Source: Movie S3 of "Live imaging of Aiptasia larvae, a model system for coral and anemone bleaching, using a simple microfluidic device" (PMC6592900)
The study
The authors build a single-layer PDMS device with an array of paired triangular traps to hold swimming larvae of the sea anemone Aiptasia (Exaiptasia pallida) in flowing seawater, so that live larvae and their symbiotic algae can be imaged over time.

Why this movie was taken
It is an example fast time course (Capture 1) of one larva in plain seawater, without any stressor. The larva (3-5 days old) had been infected with Symbiodinium (clade A) algae, about 5-10 µm long. Transmitted light only, no fluorescent marker; 50 ms exposures, 20X, 5 z-slices 3 µm apart, of which one mid-plane is shown (label "Plane 3"). The two large triangles are the trap walls; the gap between them is the trap aperture (20 µm by design). Flow is lowered from 125 to 100 µL/min in the first frames. The printed clock runs from 0 to 19 min 57 s over 354 frames, about 3.4 s apart. Scale bar 100 µm.

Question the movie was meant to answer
What do a trapped larva and the algae inside it do over about 20 min in seawater, and how much of this can be followed in transmitted light alone?

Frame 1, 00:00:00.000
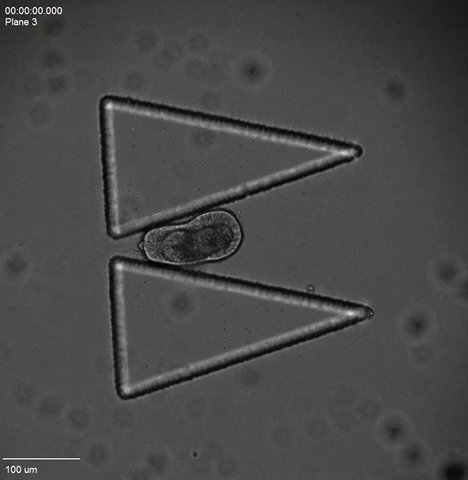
The system is a planula larva of Aiptasia, a swimming two-layered animal that can host photosynthetic algae. Its outer layer, the ectoderm, consists of tall, ciliated columnar cells, seen here as a pale, radially striped rim; beating cilia normally drive it through the water. A thin mesoglea separates this from the endoderm, which lines the gastric cavity. From other work, algae enter through the mouth and endodermal cells engulf them, keeping them in symbiosome vacuoles, where they exchange photosynthate for inorganic nutrients.

The larva, about 130 µm long, now lies wedged between the trap walls, probably pressed there by the flow toward the narrow aperture. It is soft enough to be indented at mid-body, though its own contraction could contribute to this waist. Both layers look continuous, so the tissue seems intact. A small clear bulge faces the aperture, perhaps mucus or extruded material, and fine filaments at the opposite end may be cilia or discharged stinging threads; neither settles which end is oral.

The dark interior probably combines endoderm, yolk and algae, but without chlorophyll fluorescence single algae cannot be identified confidently. With no stressor applied, the movie asks whether the larva keeps moving and reshaping, and whether its algae stay put.

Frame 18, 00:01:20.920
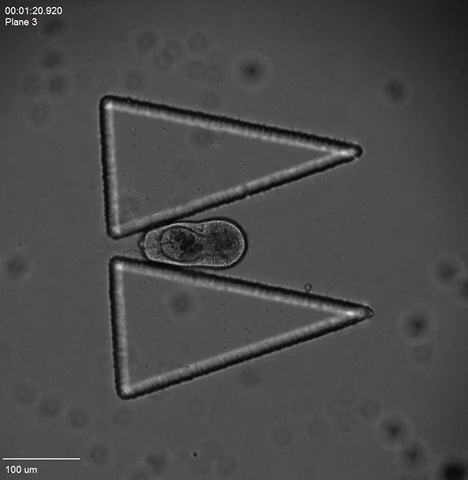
The larva is actively turning in the trap, most likely rolling about its long axis while the end facing the aperture stays seated. Its free end swings from one wall toward the other within about 40 s and returns by 67 s, and the surface filaments travel with it from one flank to the other and back. A bent body rolling once in roughly a minute would do this. Side-to-side bending could too, but the changing internal view favours rolling. Ciliary beating is the probable motor, since planulae normally spin as they swim, although steady flow may contribute.

The waist persists as the body turns away from the wall, so the earlier idea that the trap indents it is at best partial; it is probably largely the larva's own shape.

Rolling brings a cluster of dark, rounded bodies, each about 8–10 µm, into sharp view inside the endodermal outline. Their size fits algae, probably still inside the host, but their coming and going reflects the turning focal section, not uptake or expulsion.

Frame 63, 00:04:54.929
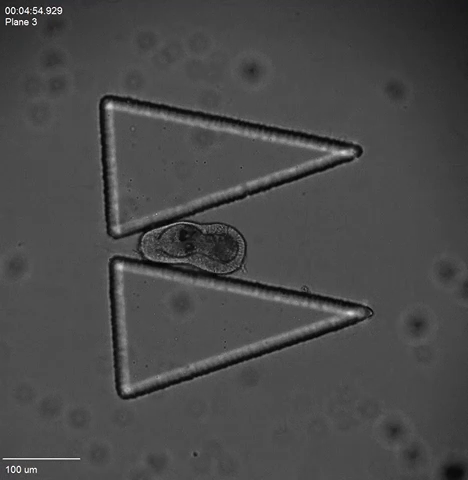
The larva is still rolling in the trap nearly five minutes in, and midway it also shortens and lengthens again, most likely a slow contraction and relaxation. From about 3:05 to 3:35 the body loses roughly 6–7% of its length and its waist almost disappears. It stays so for most of a full roll, until about 4:20, and has its length and waist back by 4:45. Views at the same roll angle differ (mouth edge-on at 2:56 and again at 4:02), so tilt alone does not explain it. Contractile epithelial cells squeezing the fluid-filled cavity could do this; late anemone planulae are known to contract by a muscular-hydraulic system [PMC13499137].

Rolling goes on throughout: the free end changes walls about every 33 s, so ciliary drive has probably not tired. The filaments face one wall at about 4:17 and the other now, so they are probably fixed to one off-axis patch of ectoderm.

Now the endoderm narrows with the ectoderm at the waist, forming two connected lobes, so the whole body wall is constricted, probably with the gastric cavity inside it. Two or three dark, alga-sized bodies lie in the lobe nearer the aperture. They are probably retained algae, but individuals cannot be matched between turns, and no release is visible.

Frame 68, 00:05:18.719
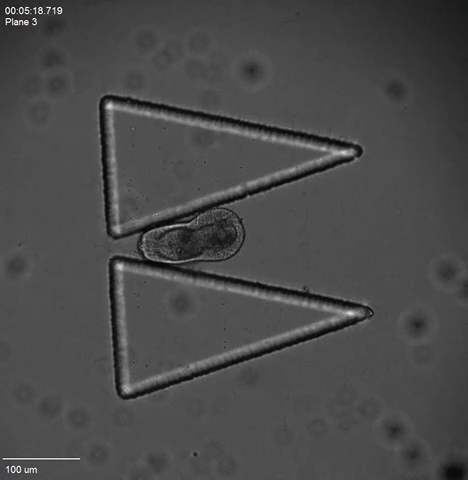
The larva completes nearly another half-roll, and the turn exposes what is probably its mouth and pharynx. Near 5:00–5:04 a fine channel runs from the aperture-facing tip into the interior, then leaves view as the body turns. The same channel can be made out in earlier turns, near 0:43, 1:16 and 1:49. An inturned pharynx leading to the gastric cavity would look like this; a fold of compressed ectoderm is the main alternative.

If so, that end is oral, which the first note left open, and the clear bulge there could be mucus or tissue at the mouth. The filaments at the free, presumably aboral, end might then be the apical tuft, which Aiptasia planulae carry at the aboral pole [PMC4726165], though their off-axis position makes this uncertain. Anemone planulae generally swim aboral end first, so this larva may be driving against the flow that holds it.

The filaments leave one flank after 4:59 and are only reaching the other now, and matching views recur about every 65 s, so a turn takes slightly more than a minute. The dark bodies blur, and similar ones appear on the opposite flank of the same lobe, as expected if algae are carried round inside the endoderm. None is seen leaving.

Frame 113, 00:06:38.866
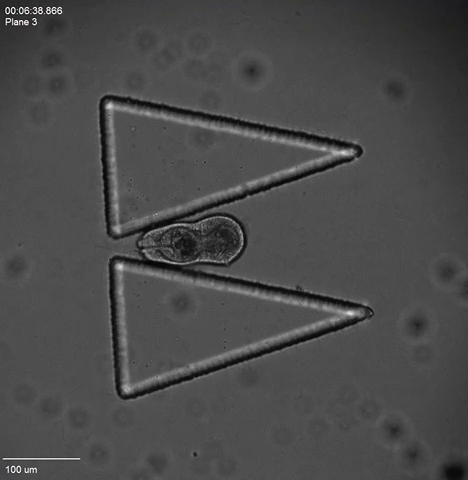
The larva keeps rolling, and this turn gives the best evidence yet that its mouth faces the aperture. A straight channel runs about 30 µm inward from a cleft tip and ends at the rounded endodermal sac, as expected of an ectoderm-lined pharynx opening into the gastric cavity. It comes into view near 6:08 and again now, about half a turn apart, so a fixed structure passing through focus explains it better than a passing fold. The clear bulge is therefore probably lip tissue on either side of the mouth, rather than mucus or extruded material.

The free end swings to one wall, across to the other and back within about 70 s, so the turning rate is little changed and the cilia are probably still driving it.

A compact cluster of dark bodies sits in the oral lobe of the endoderm, just beyond the pharynx. These are probably algae, although whether they are inside endodermal cells or loose in the cavity cannot be told here. None is visible in the pharynx or leaving the mouth.

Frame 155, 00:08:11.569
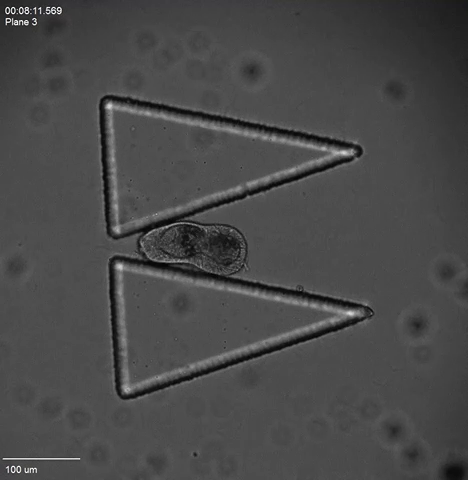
The larva completes about one and a half more turns, and it returns to nearly the same view after each full one. At 7:08 and again now, 63 s apart, its free end leans on the same wall, the filaments sit on the same flank, and dark bodies lie in matching parts of the oral lobe. This recurrence supports steady rolling, probably driven by cilia, rather than irregular bending.

It also bears on the algae: dark bodies that return to the same place after a turn are probably held in endodermal cells rather than tumbling freely in the gastric cavity, though individuals still cannot be matched.

The pharynx channel is sharp at 6:38, lost by 6:58, sharp again at 7:18, and absent now. A centred round tube should stay in view throughout a roll, so the channel is probably a flattened slit seen edge-on, as in other anthozoans, or lies off-axis. The waist persists, and no alga is seen leaving the mouth.

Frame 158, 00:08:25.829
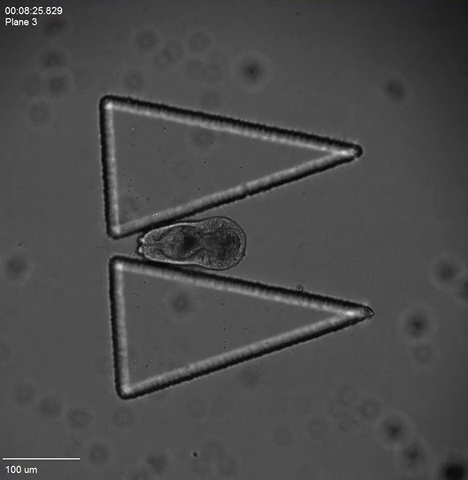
The larva rolls about another quarter turn, bringing its bend out of the plane of view, so the curved body now looks almost straight and symmetrical. As the free end leaves one wall, the aboral filaments shorten and nearly vanish, as expected if their patch of ectoderm is turning toward or away from us. The waist remains on both flanks, with thick ectoderm pressing in on the endoderm. It is therefore probably a constriction around the body, not just the inside of the bend.

The pharynx channel is clear again at 8:21, 63 s after its view at 7:18, which fits one turn and a fixed slit. Two small refractile points flank its opening, probably lip tissue, though attached mucus is possible.

The aboral ectoderm also shows a brief corner at 8:21, perhaps a passing ridge or slight contraction. The dark bodies merge into a blurred mass in the oral lobe; none is seen leaving.

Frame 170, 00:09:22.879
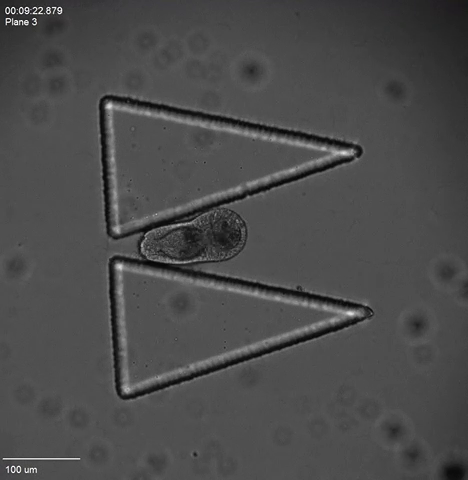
The larva completes roughly one more full roll, and it is now turning faster. The oral end stays seated while the aboral lobe leans on one wall, crosses to the other by 9:03 and is back now, in nearly the view it had at 8:35. The mouth comes edge-on at 8:21, 8:49 and 9:13, so half a turn now takes 28 and then 24 s instead of about 33 s. A turn has thus shortened from about 65 s to about 50 s. Stronger ciliary beating is the probable cause, although less friction against the walls could also do it.

The corner on the aboral ectoderm returns at 9:13, 52 s after it appeared at 8:21, together with the cleft mouth. It is therefore more likely a fixed ridge or protruding patch carried round by the roll than the contraction I offered as an alternative.

Several dark, rounded bodies sharpen near the waist at 8:54 and shift across the oral lobe as a group by 9:03. Moving together with the body fits algae held in the endoderm. Dark patches also lie in the aboral lobe, possibly more algae, though yolk is not excluded. No body is seen leaving the mouth.

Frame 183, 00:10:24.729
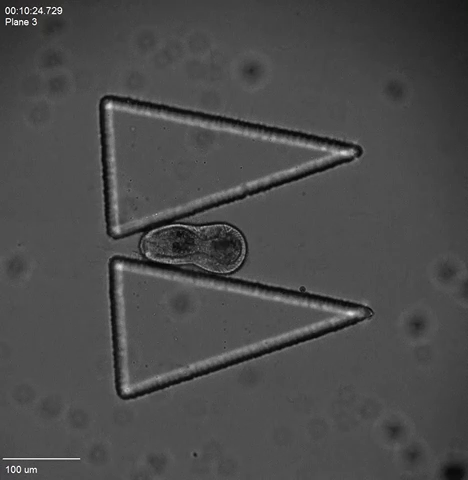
The larva opens its mouth, and it does so while rolling at its fastest. In earlier turns the edge-on mouth was a fine line between thick lips, and the pharynx a straight channel into a rounded endodermal sac. At 9:32 the lips stand apart, and at 9:51 and 10:15 they are rounded with a clear gap between them. The thick pharyngeal tissue has thinned and the endodermal outline now runs almost to the lips. Both edge-on views of each turn change, and body length hardly does, so roll angle does not explain it. The pharynx is probably opening, perhaps partly everting; muscle tone, cavity pressure or the suction of the flow could each contribute.

The aboral lobe leans on one wall, crosses to the other, and these views recur about 43 s later (9:22 and 10:05, 9:41 and 10:24), against about 65 s in the first eight minutes. Stronger ciliary beating is probable, but less wall friction could also explain it. The aboral corner lies on one flank at 9:32 and on the other at 9:51, as a fixed ridge carried round by the roll would.

Now the endoderm narrows to a neck between the lobes, with dark, alga-sized bodies just on its oral side, as at 9:41. They are probably still held in place. None is seen leaving the open mouth.

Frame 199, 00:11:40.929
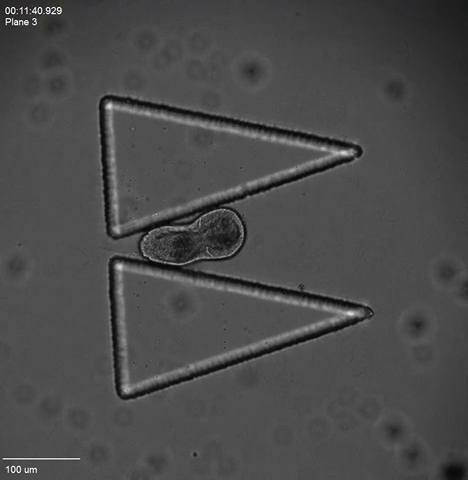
The larva keeps rolling with its mouth still open, but the speeding-up has not continued. The aboral lobe returns to one wall after about 50 s (10:24 to 11:17), and the mouth comes edge-on at 10:39, 11:02 and 11:26, so a turn takes about 48 s. That is slower than the 43 s just before, yet still well faster than the 65 s of the first eight minutes. Ciliary drive has therefore probably stayed raised, or wall friction low, after a brief peak.

The lips are parted in each of these edge-on views, more widely at 10:39 than at 11:26. A slightly different roll angle or small lip movements could explain that difference. The aboral corner shows again at 11:26, as expected of a fixed ridge.

Now the waist carries sharp creases on both flanks, absent from the similar view at 10:48. The body wall may be folding under a mild contraction, or this plane cuts a more superficial part of the constriction. Overall length hardly changes.

A compact dark cluster sharpens in the oral endoderm at 11:02, then blurs; it is probably retained algae, and none is seen leaving.

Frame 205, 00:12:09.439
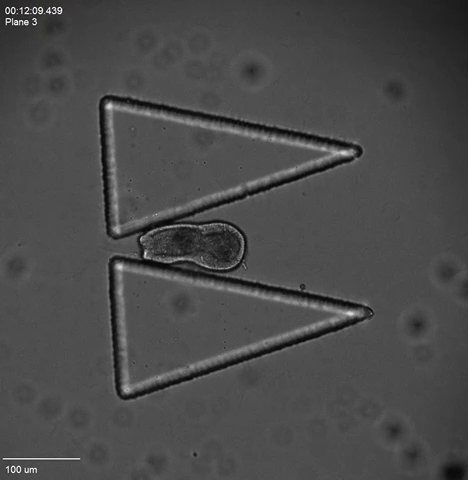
The larva makes a little over half a roll at about its settled rate: the filament patch passes from one flank at 11:45 to the other by 12:04–12:09, fitting a turn near 50 s. Cilia are probably still the motor.

Midway, the roll carries alga-sized bodies into focus in both endodermal lobes. Several separate dark bodies, roughly 10 µm across, stand out at 11:59, and the oral group lies nearer one flank at 12:04 before blurring. Discrete bodies in the aboral lobe make algae there more likely than the diffuse patches did, though yolk is not excluded. No body is seen leaving the mouth.

The pharynx slit opens to view at 11:50, then the tip looks rounded, and now it is blunt with two separated lips. Viewing angle explains this most simply, although lip movement remains possible. The sharp waist creases fade within seconds while body length holds, favouring a changing section through the constriction over a contraction.

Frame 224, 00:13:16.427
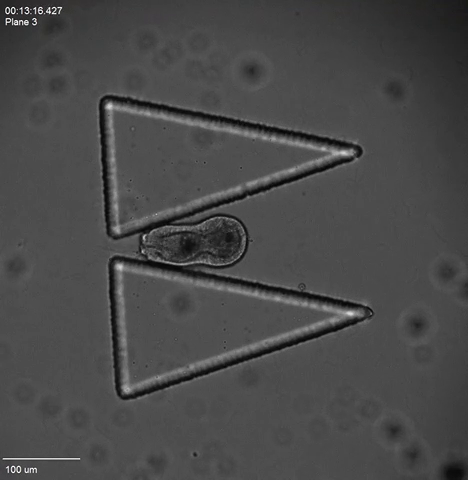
The larva makes just over one roll, and partway through it probably contracts briefly. At 12:38 the body is about 8% shorter and less waisted, with the oral tip drawn back a few micrometres from the aperture; by 13:00 it has recovered. The mouth is edge-on at 12:38 just as it was at 11:50, when the body was long, so contraction is likelier than tilt. The turn is also slower: the filaments return to the same flank after about 58 s, against about 48 s before.

The tip alternates between two parted lips (12:09, 12:38, 13:08) and a smooth, rounded end (12:23, 12:57), roughly every quarter turn. A flattened mouth and pharynx seen alternately edge-on and broadside would do this, consistent with the bilateral plan of anthozoans. The edge-on lips nevertheless stay wider apart than in the first nine minutes, so the mouth has stayed partly open.

Now a dark mass about 20 µm wide, probably clustered algae, lies just oral to the waist, with an alga-sized body in the aboral lobe. A similar mass lay near the midline about half a turn earlier. If it is the same one, it sits near the body axis, so some algae could be in the gastric cavity rather than in endodermal cells. None is seen leaving.

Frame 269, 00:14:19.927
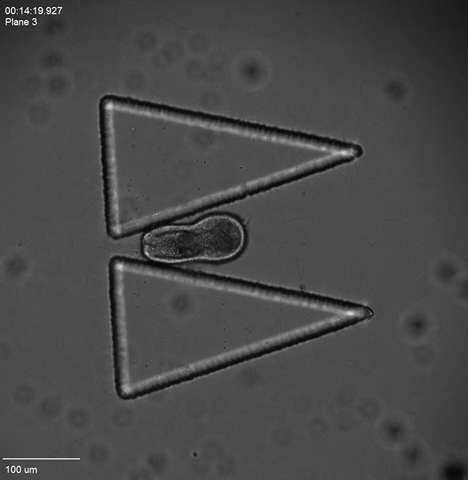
The larva completes about one and a quarter more rolls at a steady 50 s or so per turn, so its ciliary drive is probably back near its earlier level. The filament patch points straight back again after 52 s (13:16, 14:08), and the lean of the aboral lobe on one wall recurs after 54 s (13:26, now). The preceding turn of about 58 s was therefore probably a passing slowdown that went with the brief shortening.

The mouth is cleft at 13:37 and 13:58, with a smooth tip between, as expected of a slit seen edge-on twice per turn.

The dark mass just oral to the waist is not one fixed clump on the axis. It resolves at 13:30–13:37 into several rounded, alga-sized bodies, leans toward one flank at 13:44–13:50, and individual bodies cross the lobe in about 10 s as the larva turns. It is therefore probably a group of algae spread around the lobe and carried by the body wall, centred in view only when they overlap. That fits algae in endodermal cells around a narrow cavity, though a clump turning inside the cavity is not excluded. Dark bodies in the aboral lobe also shift as it turns. None is seen in the pharynx or leaving.

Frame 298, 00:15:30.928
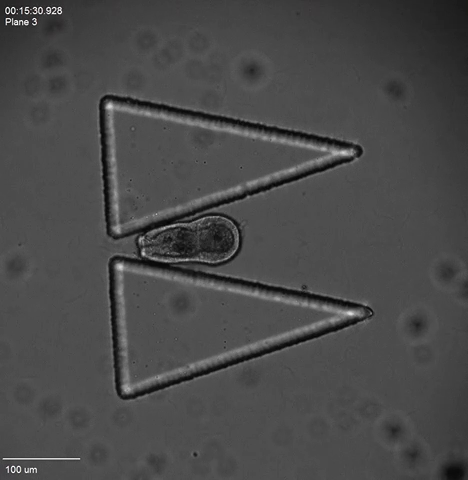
The larva keeps rolling, but it slows and shortens for a while before recovering, which again looks like a mild contraction. The mouth is edge-on at 14:28 and next at 15:07, a half-turn of 39 s against about 26 s before. During this slow half-turn the body becomes about 7% shorter, with a shallow waist (14:40–14:55), and it is long again by 15:07. It was long in a similar broadside view at 13:50, so tilt is the weaker explanation. Weaker ciliary drive while contracted, or more contact with the walls, could slow the turn.

The oral end, which had been set back a few micrometres at 14:28, moves about 6 µm toward the aperture and so returns to about the depth it held early in the movie. Relaxation after the contraction or the steady flow could do this. The lips are cleft at 15:07 and now.

A compact dark mass, probably algae, lies near the midline just oral to the waist at 15:07, in line with the pharynx channel. Now a fine line crosses the waist, probably an endodermal fold, with alga-sized bodies on both sides and one nearer the pharynx. Whether that one moved or merely came into focus is unclear; none is seen leaving the mouth.

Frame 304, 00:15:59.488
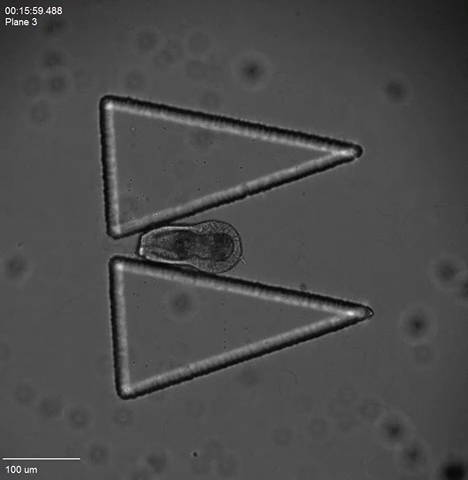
The larva makes about half a roll, still somewhat more slowly than at its fastest. The filament patch passes from one flank of the aboral end to the other in about 30 s, and the mouth came edge-on 28 s apart at 15:07 and 15:35, so a turn takes nearly 60 s rather than 48–50 s. Ciliary drive has probably eased slightly, although more wall friction would look the same. As the larva turns, the aboral lobe also changes depth: its rim loses its halo and the tall ectodermal cells come into focus as radial stripes. A bent body rolling through the focal plane would do this; bending within the plane would not.

The oral tip keeps the position it returned to, and body length changes little. The pharynx slit is sharp at 15:35 and gone by 15:45, when the tip turns blunt, as expected of a flattened mouth moving from edge-on toward broadside.

The endoderm again shows a neck, with dark, probably algal clusters on both sides. The body near the pharynx is no longer distinct within seconds, so it was probably a focus effect. No body is seen leaving the mouth.

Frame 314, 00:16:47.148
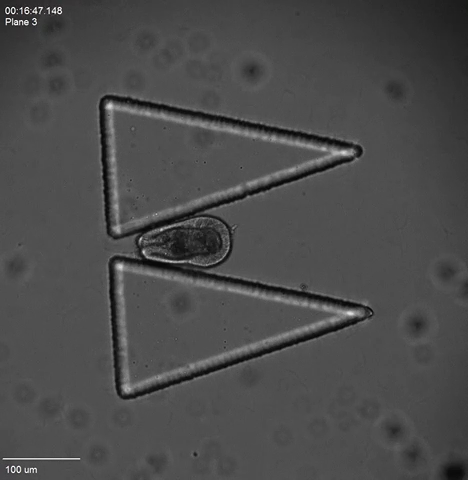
The larva still rolls the same way, but probably more slowly. The aboral filaments pass from one flank across the end to the other in a single sweep lasting about 40 s, whereas half a turn recently took about 30 s. The cleft mouth agrees: it shows at 16:09, gives way to a rounded tip, and returns only now, 38 s later. Weaker ciliary drive or more wall friction could slow it; one half-turn cannot show a lasting decline.

The body also shortens gradually by about 8–9% while its oral end stays nearly seated, and the waist flattens. Tilt of the bent axis could still contribute. However, the edge-on view at 15:35 was clearly longer than the nearly edge-on view now, and two shorter episodes like this came with slower turns before, so a contraction is more likely.

A compact dark mass, probably algae, sharpens just oral to the waist at 16:09–16:14. A dark spot lies about 10 µm off the midline at 16:33, on the side toward which the filaments are moving. If it is part of the same group, some algae turn with the endoderm. None is seen leaving.

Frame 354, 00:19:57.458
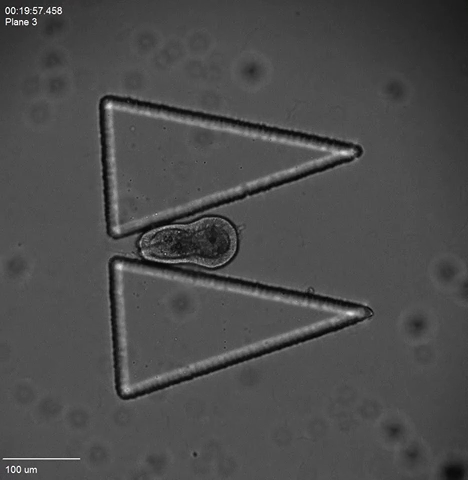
The larva is still alive and rolling as the movie ends, but much more slowly, and its long contraction has mostly relaxed. The filaments lie on one flank at 16:47, reach the other near 17:25, return by 18:22, cross again by 19:05 and are back now. That is one slow turn of about 95 s each time, roughly half the rate of a few minutes earlier. The mouth agrees, coming edge-on only at 16:51, 17:39, 18:36 and 19:19. Ciliary drive has probably weakened, although a shorter, plumper body pressed on both walls would also turn more slowly.

The body stays short, with a shallow waist, through a whole turn until 18:22, about 11% shorter than at 15:35. It then regains about 7% and a deeper waist by 18:56, dips briefly near 19:20 and is long again now. The filament patch lies on the same flank at 16:47, 18:22 and now, yet only now is the body long, so roll angle does not explain the change. Slow contraction with fluid redistributed into the waist is probable. Coral planulae can contract and arrest their cilia together [PMC13245902], but here rolling stays slow after the body lengthens.

Alga-sized bodies remain in both endodermal lobes, including a granular one near the pharynx, and none is seen leaving. Transmitted light therefore follows the larva's motion and shape well, but dark bodies only for seconds at a time, not through a turn.

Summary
The Aiptasia planula has a ciliated ectoderm around an endoderm that hosts algae. Flow probably holds its presumed oral end toward the aperture, while cilia probably make the bent body roll about its long axis, about 19 times in 20 min and always in the same sense. A turn takes about 65 s for the first eight minutes, about 40 s near 9:30, about 48 s until 12:00 and 50–70 s until 16:00. The last turns take about 95 s each. Twice per turn the slit-like mouth and pharynx come edge-on. The mouth is a closed line until about 9:13; from 9:32 its lips stand apart and the pharynx looks opened, and the lips stay at least partly parted. The body shortens and loses its waist several times (3:30–4:20, 12:38, 14:40–14:55), most strongly from 16:10 to 18:22, when it is about 11% shorter than at the same roll angle at 15:35. It is nearly recovered at the end. These are probably slow contractions and relaxations. Both tissue layers look intact at 19:57, with alga-sized bodies still inside.

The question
The movie answers this partly. It is clear for the host: the larva stays alive, trapped and rolling, changes its rolling rate, opens its mouth and repeatedly shortens, all without a stressor. It is weak for the algae. Dark bodies about 8–10 µm across lie mainly in the oral lobe and also in the aboral lobe, and none is seen in the pharynx or in the aperture downstream of the mouth. When frames are 1.4 s apart (5:42–7:24, 13:07–14:48), single dark bodies can be followed for about 10 s as the roll carries them across the lobe. They cannot be matched through a whole turn or counted, and yolk or other inclusions remain possible. Transmitted light in one plane cannot show whether algae are intracellular, and an unseen release cannot be excluded. Chlorophyll fluorescence across all planes would help.

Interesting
1. The rolling rate more than doubles and then more than halves again: about 65, 40, then 95 s per turn. It could report ciliary drive and host health, though wall friction may vary too, and some slow turns coincide with a shortened body. I am confident of the rates and moderately confident that cilia drive the roll. Reversibly stopping the cilia, changing the flow and tracking beads near the surface would separate these.

2. The mouth opens near 9:30 in plain seawater, as the roll reaches its fastest, and no alga is seen to leave. Muscle tone, cavity pressure or suction by the flow could open it. I am confident that it opens, since both edge-on views of each turn change, but not why. Changing the flow and adding a muscle relaxant would test the cause. In this device an open mouth alone is then not a sign of algal expulsion.

3. Shortening comes with a shallower waist and lasts through whole turns, so weakly contractile epithelia around a fluid-filled cavity are more likely than tilt. I am fairly confident of contraction; F-actin staining, relaxants and z-stacks would test it. The dark bodies oral to the waist are carried round with the roll, which fits algae in endoderm around a narrow lumen, but a clump turning inside the cavity is possible. Confocal chlorophyll imaging with labelled host membranes and a dye filling the cavity would distinguish these.

